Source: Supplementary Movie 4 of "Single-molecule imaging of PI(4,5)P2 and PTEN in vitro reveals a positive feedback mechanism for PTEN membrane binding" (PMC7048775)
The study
PTEN is an enzyme that removes a phosphate from the membrane lipid PI(3,4,5)P3, producing PI(4,5)P2. The authors track single PTEN molecules on artificial lipid bilayers and in living Dictyostelium discoideum cells, to test how PTEN's basic amino acids and PI(4,5)P2 affect its membrane binding and movement.

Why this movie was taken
It is the living-cell counterpart of the bilayer experiments. Wild-type (Ax2) cells express HaloTag-fused PTEN labelled with the red dye TMR, shown in greyscale. TIRF illumination images the basal plasma membrane; white spots are single labelled PTEN molecules bound there. Three panels: left, normal PTEN (WT); centre, R47A (arginine 47 changed to alanine); right, N4 (K11, K13, R14 and R15 changed to alanine). The cells also have their own unlabelled PTEN. Frames are 16.5 ms apart, for about 5 s; the printed clock runs from 0.02 to 5.00 s. Scale bar 5 µm.

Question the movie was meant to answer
How do single molecules of normal and mutant PTEN compare in their binding to, and movement on, the membrane of living cells?

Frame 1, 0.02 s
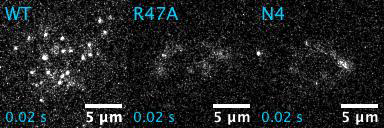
PTEN in Dictyostelium shuttles between the cytosol and the inner face of the plasma membrane, where it converts PI(3,4,5)P3 to PI(4,5)P2 and so restrains PI3K signalling. Its hold on the membrane is brief and relies partly on basic residues meeting acidic lipids. Because PI(4,5)P2 is both product and likely anchor, PTEN could help retain itself where it has worked. The two mutants test this by removing positive charge, either at R47 or at the N-terminal K11/K13/R14/R15 cluster. A bound molecule moves slowly enough to form a spot within a 16.5 ms frame, whereas cytosolic PTEN diffuses fast enough to blur into haze.

At this instant, wild-type PTEN occupies the basal membrane as some two dozen separate molecules scattered across the cell's footprint, with no obvious clustering at one end. R47A shows mostly diffuse patches with perhaps one or two faint spots. N4 shows a hazy band with a brighter end, and one sharp spot well apart from it. The haze is probably unbound or very mobile PTEN, or autofluorescence, near the membrane. Fewer bound mutant molecules would fit weakened binding, but expression and dye labelling may differ between cells, and one frame cannot give dwell time or mobility.

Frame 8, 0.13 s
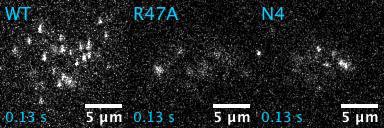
Wild-type PTEN is already turning over on the membrane. Several molecules hold almost the same position throughout this 0.11 s, so they are bound and moving slowly. Others, especially in the lower half of the footprint, vanish within about 50 ms, and at least one appears near 0.10 s and remains. Losses probably reflect dissociation into the cytosol, though dye bleaching or blinking could contribute; gains suggest fresh binding. The late elongation of many spots in the same direction suggests shared image motion, not diffusion.

N4 does reach the membrane: faint spots come and go along its hazy arc, too changeable to link securely, which fits brief binding or faster movement. Its bright end persists, probably as several molecules or autofluorescent material. The isolated spot I noted earlier never shifts or dims appreciably, so it is probably dye stuck to the glass. R47A stays mostly diffuse until one broad focus brightens at 0.12–0.13 s, too late to judge its dwell time.

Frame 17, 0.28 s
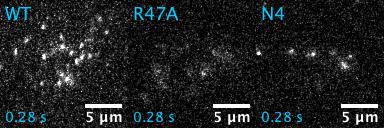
Wild-type PTEN shows a mix of long and short stays on the membrane. Several molecules in the middle of the footprint remain bound through this 0.15 s, wandering only a fraction of a micrometre, which is slow for a protein on a fluid membrane and fits anchoring through several lipid or protein contacts. Others are brief: one near the upper edge of the central group appears at 0.23 s and has gone by 0.28 s, and a molecule low in the footprint disappears after 0.22 s, by unbinding or bleaching.

R47A does bind. The focus that arose at 0.12–0.13 s fades by about 0.22 s, while another, near the cell's centre, stays recognisable from 0.22 to 0.28 s. N4 also gains two spots along its arc that hold from about 0.23 s to the end. So neither mutation abolishes membrane contact. Sparser binding remains the clearest difference, but unequal labelling could explain that, and these few events cannot yet rank dwell time or diffusion.

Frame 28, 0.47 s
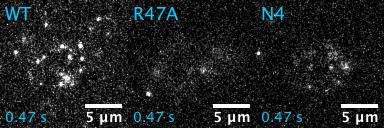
Wild-type PTEN keeps exchanging while a stable subset stays bound. Several molecules, including one near the top of the footprint and one at its centre, can be followed through the whole 0.19 s with only sub-micrometre wandering. One of a close pair to their right is lost by 0.38 s while its partner remains. A fresh molecule arrives nearby at 0.38 s and another at 0.43 s, and both remain at the end. Binding thus continues as molecules leave or bleach.

R47A gives a sharp but short visit at the cell's lower edge, seen at 0.32–0.35 s and gone by 0.38 s. Another spot about 1 µm away at 0.47 s is probably a new arrival. The central focus fades and returns at the same place, so it could be one dim bound molecule, repeated binding or autofluorescence.

N4's two arc spots are lost by 0.35 s. Its bright end keeps changing shape, which favours turnover of several molecules over fixed autofluorescent material. Neither mutant can yet be ranked.

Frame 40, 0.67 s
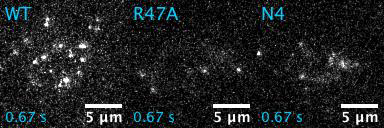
Wild-type PTEN now looks dominated by molecules that hold on: those in the middle of the footprint, including the pair on the left, stay bound for the full 0.2 s with little movement. Arrivals continue, with one joining the molecule near the top at 0.53 s and another binding beside the bright lower cluster at 0.57 s; both are still there at 0.67 s. That cluster is broader than a single spot, so it probably contains several molecules.

R47A can also stay. Its lower-edge molecule remains bound throughout, about 0.2 s, but wanders and ends just under 1 µm away, so it is held to the membrane yet moves more freely than most wild-type molecules. A new molecule near the right edge holds from 0.57 s onward. Arginine 47 is therefore not essential for stays of 0.1 s or more. The central focus barely wanders, leaving autofluorescence possible.

N4's lower-arc spots vanish by 0.50 s, and later ones appear in different places too quickly to link. This fits brief or mobile binding, but the events are too few to rank N4 against R47A.

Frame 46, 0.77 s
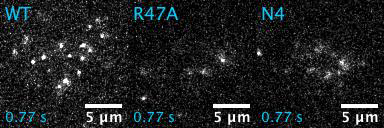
Wild-type PTEN keeps its central population bound while molecules at the periphery turn over. The pair near the top fades and is gone by 0.75 s, through release, bleaching or rapid movement. At the upper right, a molecule is clear by 0.70 s and then stays almost still. Fainter spots at 0.67–0.68 s could mark its path, which would mean about 1 µm of fast movement before it slowed, but it could also be a fresh arrival. Another becomes distinct beside the bright central doublet at 0.73 s, either separating from it or newly bound.

R47A loses its right-edge molecule by 0.68 s, ending a stay of about 0.1 s. Two sharp spots at 0.77 s, one at the lower left and one in the upper-right haze, are too new to time.

N4's lower-left spot also vanishes by 0.68 s. Another is sharp at the left for only two frames, 0.72–0.73 s, and is dim by 0.75 s, so N4 can bind very briefly, but too briefly here to judge its mobility.

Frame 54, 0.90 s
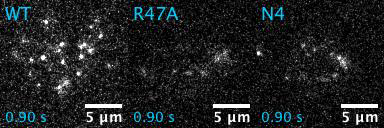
Wild-type PTEN still combines a stable core with exchange around it. Most central molecules stay bound through this 0.13 s, shifting only slightly. A molecule near the top of the footprint is faint at 0.78–0.82 s, sharpens by 0.83 s and remains, so it probably bound here and then slowed or settled. One central molecule is gone by 0.82 s, and another becomes clear by 0.83 s about 1.5 µm away. That could be a hop: in other Dictyostelium work, about 8% of PTEN molecules that left the membrane rebound within 2 µm and 133 ms (PMC4161299). Loss followed by unrelated binding is equally possible. The molecules at the left edge fade.

R47A's two newest spots are both short visits: the lower-left one is gone by 0.82 s, and the other dissolves into haze by 0.83 s. A further spot at the left flickers from 0.82 to 0.88 s.

N4 stays concentrated at its bright end, which smears along the cell's upper edge at 0.85 s and then tightens again. Rapidly moving or exchanging molecules could explain this. One upper-arc spot holds from 0.88 to 0.90 s, too briefly to time.

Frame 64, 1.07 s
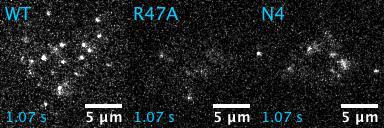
Wild-type PTEN shows two kinds of membrane behaviour side by side. Three or four molecules in the middle of the footprint stay bound for the full 0.17 s, barely shifting. Beside one of them, a neighbour that was a compact spot at 0.90 s gives way to a hazy patch that persists to 1.07 s. It may have begun moving fast enough to blur within a frame, or several brief visitors may overlap there. The crowded group to the right thins to three separate molecules, through unbinding, bleaching or drift. A second molecule joins the one near the top at 0.93 s, but only one remains by 1.03 s; a new one low in the footprint holds from 1.02 s.

R47A binds sharply in its haze at 0.98–1.03 s and is lost by 1.05 s, while a left-hand molecule arrives at 1.02 s. Its central focus, held at one site since about 0.2 s, fades gradually instead of in one step. That is unlike the loss of one dye and fits several molecules, or a small body leaving the illuminated layer.

N4's lower-arc spots are gone by 0.93 s. Its upper-arc signal shifts by up to about 1 µm between frames, so fast movement or rapid exchange is likely. The exception is a focus beside the bright end, still within about 0.2 µm of its place at the start.

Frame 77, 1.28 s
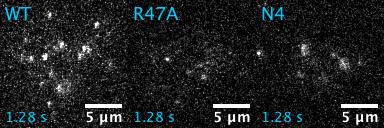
Wild-type PTEN's stable core survives another 0.2 s: two molecules left of centre and a trio on the right stay bound throughout. Members of the trio drift by about half a micrometre until they nearly overlap, probably through independent slow diffusion rather than clustering. A central neighbour is lost by 1.13 s through unbinding or bleaching. At the upper right, signal fades, smears and reappears as a compact spot at 1.28 s, which could be mobile PTEN or successive visitors.

R47A gives one of its clearest bindings so far. Its left-hand spot fades out at 1.12–1.13 s, then a sharp molecule is present nearby from 1.15 to 1.28 s. Rebinding, dye blinking or a short burst of fast movement could explain the return. It shifts by 0.3–0.4 µm in that time, so R47A can stay on the membrane for more than 0.1 s without being fixed in place, even though bound molecules remain sparse.

N4's lower-arc spots are gone by 1.13 s. Its upper-arc signal disperses into haze before concentrating again at 1.28 s, consistent with mobile or rapidly exchanging molecules; its bright end persists.

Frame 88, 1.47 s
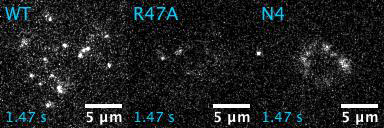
Wild-type PTEN continues its exchange, and part of its long-lived core now leaves. Two neighbouring molecules at the left hold to 1.43 s and are gone by 1.47 s, and a bright central spot dims to a small remnant; one of two overlapping molecules may have been lost. Unbinding or bleaching could explain each. Meanwhile, new arrivals below the centre become clear at 1.35 and 1.38 s and stay, and the right-hand trio remains bound without dispersing.

R47A shows its longest sharp stay yet: the left-hand molecule, bound since at least 1.15 s, remains through 1.47 s while roaming about 0.7 µm. A second binds nearby at 1.40 s and blurs by 1.47 s. R47A can therefore bind for about 0.3 s, though such events are sparse and this molecule keeps moving.

N4's upper-arc spots dissolve into haze by 1.38 s, and a lower spot seen at 1.40 s is gone by 1.47 s. Haze then outlines a ring with a dimmer middle, perhaps mobile PTEN around the cell's margin or uneven contact with the glass. Rapid movement or brief binding remains likely.

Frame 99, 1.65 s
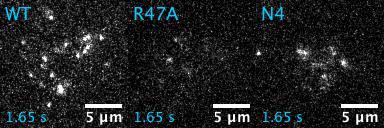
R47A extends its longest sharp stay: the left-hand molecule can be followed, with some uncertainty, to 1.65 s, making roughly 0.5 s if it is one molecule. It has not settled, wandering across nearly 1 µm since 1.47 s, and its brightness varies only mildly as it goes. Its neighbour is gone by 1.50 s; another spot appears above at 1.62 s and persists.

Wild-type PTEN keeps its right-hand trio bound, and a molecule arriving just above it by 1.50 s stays nearby throughout. A molecule farther right and lower also stays, with no more than flicker.

N4 reorganises faster: its two upper-arc foci disperse, a band about 3–4 µm long forms at 1.62 s, and by 1.65 s it has broken into separate patches. That band is too long for one membrane-bound molecule diffusing within 16.5 ms, so several mobile or exchanging molecules are likelier. Signal now enters the ring's formerly dim middle, so lasting lack of glass contact there is less likely.

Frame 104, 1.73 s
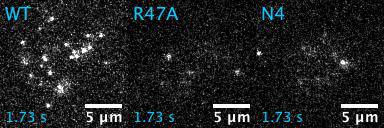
N4's signal redistributes across the cell almost frame by frame, fitting loosely held or rapidly exchanging molecules. Its upper-left focus disperses by 1.68–1.70 s, a patch spreads at the left, several compact foci appear at 1.72 s, and one frame later all but the bright end have faded to weak haze. Such a near-simultaneous loss is too quick to assign to particular releases; movement, unbinding and dye blinking could all contribute.

R47A's left-hand molecule is still traceable to 1.73 s, almost 0.6 s if it is the same one, after dimming at 1.70 s and drifting roughly half a micrometre. Its upper neighbour is lost by 1.67 s. A right-edge spot at 1.72–1.73 s shifts about 1 µm, so it is either mobile or two separate arrivals.

Wild-type PTEN gains a molecule at the lower end of the right-hand row by 1.68 s, which stays through 1.73 s. The others there mostly hold, so continued binding is replenishing the slow population.

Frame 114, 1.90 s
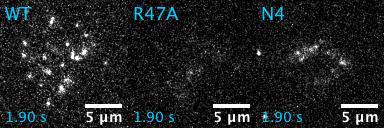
R47A's longest-held sharp molecule finally leaves: it is still visible at 1.80 s and gone by 1.82 s, a one-step loss that fits one dye unbinding or bleaching, and ends a stay of about 0.65 s if it was one molecule. It kept moving to the end, diffusing at roughly 0.5 µm²/s or more against about 0.1 µm²/s for typical wild-type molecules. So R47A can stay bound without slowing to the wild-type pace. The right-edge spot is already lost by 1.75 s. Only haze and a weak focus near the cell's centre remain at 1.90 s.

N4 stays unsettled. A sharp spot low at the left at 1.77 s blurs and is gone by 1.82 s or soon after, and another at the left edge appears by 1.85 s and is lost from there by 1.90 s. Along the upper arc, signal lies nearer the bright end at 1.85 s but forms a band on the opposite side by 1.90 s, through lateral movement, exchange or both.

Wild-type PTEN gains a second molecule near the top by 1.77 s, while the right-hand row loses its outermost member just after 1.82 s. The lower cluster separates into two foci by 1.90 s, supporting several molecules there.

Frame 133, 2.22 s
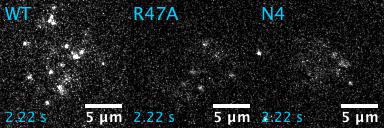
N4's arc keeps reorganising while its bright end holds. At 2.00 s the arc resolves into several separate foci, including one at the left edge that fades by 2.03 s and is back about half a micrometre away at 2.07 s, either a mobile molecule or a replacement. By 2.12 s most of the arc away from the bright end has faded to haze, and it partly recovers at 2.17 s. The bright end looks dim only in the single frame at 2.22 s, too brief to count as loss of binding there.

R47A makes a right-edge contact that is weak from 1.95 s, sharpest at 2.05 s and gone by 2.07 s. An upper molecule comes and goes from 2.13 to 2.22 s, shifting by about 0.4 µm. A dim focus near the cell's centre keeps to virtually one place, so it may be autofluorescence or a small body inside the cell rather than one PTEN molecule. It lies more than 1 µm from the central focus that faded by about 1.1 s.

Wild-type PTEN holds its core: the lowest molecule, one left of centre and the right-hand neighbours remain throughout. Around it, the lower left-edge molecule is lost by about 2.13 s, and a visitor beyond the right-hand row lasts only from 2.00 to about 2.12 s. Release or bleaching could end either.

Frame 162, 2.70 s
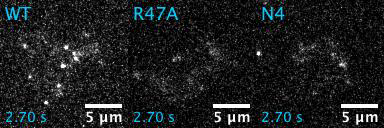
N4 can hold one place for longer than its restless arc suggested. A molecule beyond its bright end stays sharp at nearly the same position from 2.22 to 2.50 s, is absent at 2.52–2.55 s, then returns to the same place by 2.57 s and is faint at 2.70 s. Blinking or a second binding could explain the return, and dye on the glass is possible. The bright end stays at full strength, and the focus beside it also keeps its place, so the cell has two steady N4 sites; an upper-left band re-forms by 2.70 s, so exchange or movement continues elsewhere.

R47A keeps an upper contact at almost one spot through the interval, flickering and sharpest at 2.25–2.28 and 2.50–2.52 s. It could be one held molecule or repeated binding. The central focus weakens, and a second dim focus appears about 1 µm below it from about 2.5 s. Left-hand foci come and go, and a sharp right-edge visitor lasts from 2.55 to 2.63 s.

Wild-type PTEN keeps its lowest, central and left-edge molecules, and one left of centre strengthens from 2.53 s. The top group falls to one by 2.43 s and fades out by 2.70 s. Fewer spots than at the start suggest bleaching, release or both are outpacing visible replacement.

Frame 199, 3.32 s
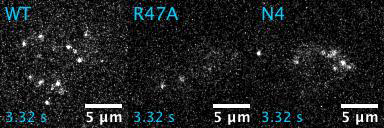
Wild-type PTEN partly rebuilds its bound population, which slows the net loss without reversing it: about 13 clear molecules are visible on average late in this interval, against nearly 20 in the opening third of a second. Several molecules reach the upper and left parts of the footprint between 2.90 and 3.12 s, while a right-side visitor, sharp from 2.75 to 2.85 s, is gone by 2.88 s. The right-hand trio, the lowest molecule and the left-edge one stay throughout. Two trio members drift to more than 1 µm apart, consistent with slow independent diffusion. The molecule left of centre finally disappears by 3.22 s, through release or bleaching.

R47A's central site empties by about 2.95 s, but the focus about 1 µm below it brightens and then drifts sideways by roughly 1 µm by 3.32 s. It is broader than a single molecule and dims and recovers without being lost, so a small moving body, or several molecules together, fits better than fixed autofluorescence. A separate sharp molecule at the lower left stays from 3.13 to 3.32 s, wandering about 0.7 µm.

N4's left arc repeatedly fades and recovers, while its bright end resolves into several foci by 3.32 s, supporting multiple molecules there. A lower-left spot recurs at one place from 3.00 to 3.23 s with short gaps, where one also showed at 1.77 s; it lies outside the main footprint, so dye on the glass is possible.

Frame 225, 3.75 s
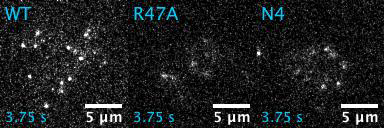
N4 now loses much of its foothold at the bright end. Several foci there reduce to one strong spot by 3.47 s, separate again at 3.60 s, then fade to weak haze by 3.65 s and recover only partly by 3.75 s. This is the first lasting drop there and makes fixed autofluorescent material unlikely; release, dispersal and bleaching all remain possible. A focus on the upper arc recurs within about 0.6 µm from 3.53 to 3.75 s, so even N4 may sometimes hold for 0.2 s. A spot also returns, at 3.63–3.72 s, at the site beyond the bright end that was occupied before 2.8 s.

Wild-type PTEN contrasts clearly: the upper-left pair, the left-edge molecule, the lowest molecule and the outer two of the right-hand trio stay bound throughout. The trio's middle member disappears and returns at nearly the same place, suggesting dye blinking or rebinding. A molecule beyond the trio is also held, and another arrives below the centre by 3.68 s.

R47A loses its sharp lower-left molecule by 3.33 s. The slow focus beside it drifts on by about another micrometre, having moved more than 2 µm since it brightened, a directed path more like a small transported body than random diffusion. Other contacts pass quickly: a left-hand molecule lasts from 3.55 to 3.63 s, and a row of spots about 4 µm long at 3.60 s, probably several molecules, is gone in the next frame.

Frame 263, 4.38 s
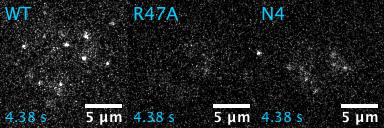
Wild-type PTEN thins to a smaller bound set, but its most persistent molecules still hold. The left-edge molecule, the outer two of the right-hand trio, one at the upper right and one below the centre remain through 0.63 s; the outer two separate from about 2.2 to 3.0 µm, fitting slow independent diffusion. The trio's middle member is lost by about 4.1 s, and the lowest molecule fades after 3.85 s, through release or bleaching. Binding continues: an upper visitor is sharp from 4.18 to 4.32 s and gone by 4.33 s.

R47A makes one contact low in the cell at 4.07–4.17 s and one high from 4.15 to 4.35 s, flickering and roaming over about 0.8 µm. The first is perhaps a 0.1 s stay and the second about 0.2 s if it is one molecule; R47A then falls to haze.

N4 has steady sites as well as restless ones. The focus at its upper right lies where one has been visible since the start, so repeated binding at a fixed site or a small immobile body is likelier than one held molecule. A second, sharper focus at the lower left holds within about 0.2 µm from about 3.73 s, while the bright end stays near half its earlier strength. The rest of the arc keeps rearranging.

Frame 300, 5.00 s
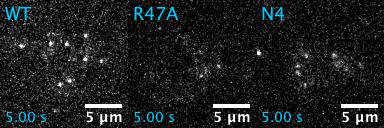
Wild-type PTEN ends the movie sparser than it began, with about ten clear molecules against about two dozen at the start, but those that remain are slow and still being replenished. The left-edge and upper-right molecules, one in the right-hand group and one below the centre hold through 0.62 s with little movement; all four sites have been occupied for more than 2 s. The group's outer member is lost or moves inward by 4.48 s. A central spot is absent by 4.58 s and back in place by 4.90 s, suggesting blinking or rebinding. New molecules hold at the upper left from 4.80 s and beside the below-centre one from 4.90 s.

R47A binds low near its centre at 4.75 s and stays recognisable, dimmer, to 5.00 s, a stay of about 0.25 s among shorter visits.

N4's signal swells, fades by 4.80 s, brightens and thins again. Its upper-right focus keeps its place, blurred at 4.68 s. Its sharp lower-left focus disappears at about 4.88 s after more than 1 s in place, the nearest N4 comes to a wild-type stay.

Overall, both mutants bind, but long, slow stays are commonest in wild type. That fits weakened anchoring, without separating affinity from labelling level or showing that PI(4,5)P2 is the anchor.

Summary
PTEN moves between cytosol and plasma membrane, where it converts PI(3,4,5)P3 to PI(4,5)P2. Wild-type PTEN starts with about two dozen bound molecules across the basal membrane (0.02 s). Many leave within about 0.1 s, but others stay for seconds: three can be followed almost frame by frame for about 3–3.7 s, drifting slowly. Replacement continues to the end, yet only about ten clear molecules remain at 5.00 s.

R47A shows mostly haze and passing contacts. Its longest clear single molecule stays from 1.15 to 1.80 s but keeps moving. N4 signal keeps redistributing along an arc (1.65–1.73 s). Its bright end drops to about half strength after 3.63 s, so it is probably several molecules. A focus beside it keeps one place for the whole movie. The unchanging spot outside the arc is probably dye on glass.

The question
Largely answered for these three cells. All three proteins bind, but typical visible stays are about 0.14 s for wild type and 0.07 s for each mutant, and 33 wild-type stays exceed 0.5 s against 5 for R47A and 8 for N4. Compact wild-type spots diffuse at about 0.1 µm²/s; compact R47A and N4 spots diffuse at roughly 0.6–0.7 µm²/s. The two mutants cannot be ranked. Related Dictyostelium work found PTEN states at about 0.04, 0.13 and 0.69 µm²/s, the fastest leaving the membrane soonest (PMC3542079), so the mutants resemble the fast, weakly held state. One cell per variant, unknown labelling and imperfect linking limit the numbers. PI(4,5)P2 is not imaged or altered, so its role is untested here.

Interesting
First, lipid binding alone may not explain the slow wild-type state. In the companion bilayer movie with 10% PI(4,5)P2, wild type again binds most often, but moves at about 4 µm²/s, roughly forty times faster than in the cell. A membrane protein partner, as proposed before (PMC3542079), or a more viscous cell membrane could account for this. Moderate confidence; test by tracking PTEN and a lipid probe in the same cells.

Second, wild-type spots fall by nearly half while mutant numbers do not fall. The same dye bleached at about 0.1 per second in earlier work (PMC3542079), enough to deplete a set retained for seconds but not one constantly renewed from the cytosol. A change in cell contact could also do this. Low to moderate confidence; vary the laser power.

Third, the mutants' slowest foci are mostly not ordinary single molecules. R47A's central focus fades gradually (0.7–1.1 s), another moves more than 2 µm in about 1 s (2.8–3.7 s), and N4's fixed upper-right focus lasts throughout; all are broader than one dye. Small vesicles, clusters or autofluorescence are possible, and they could inflate apparent mutant dwell times. Moderate confidence; image unlabelled cells and a vesicle marker.

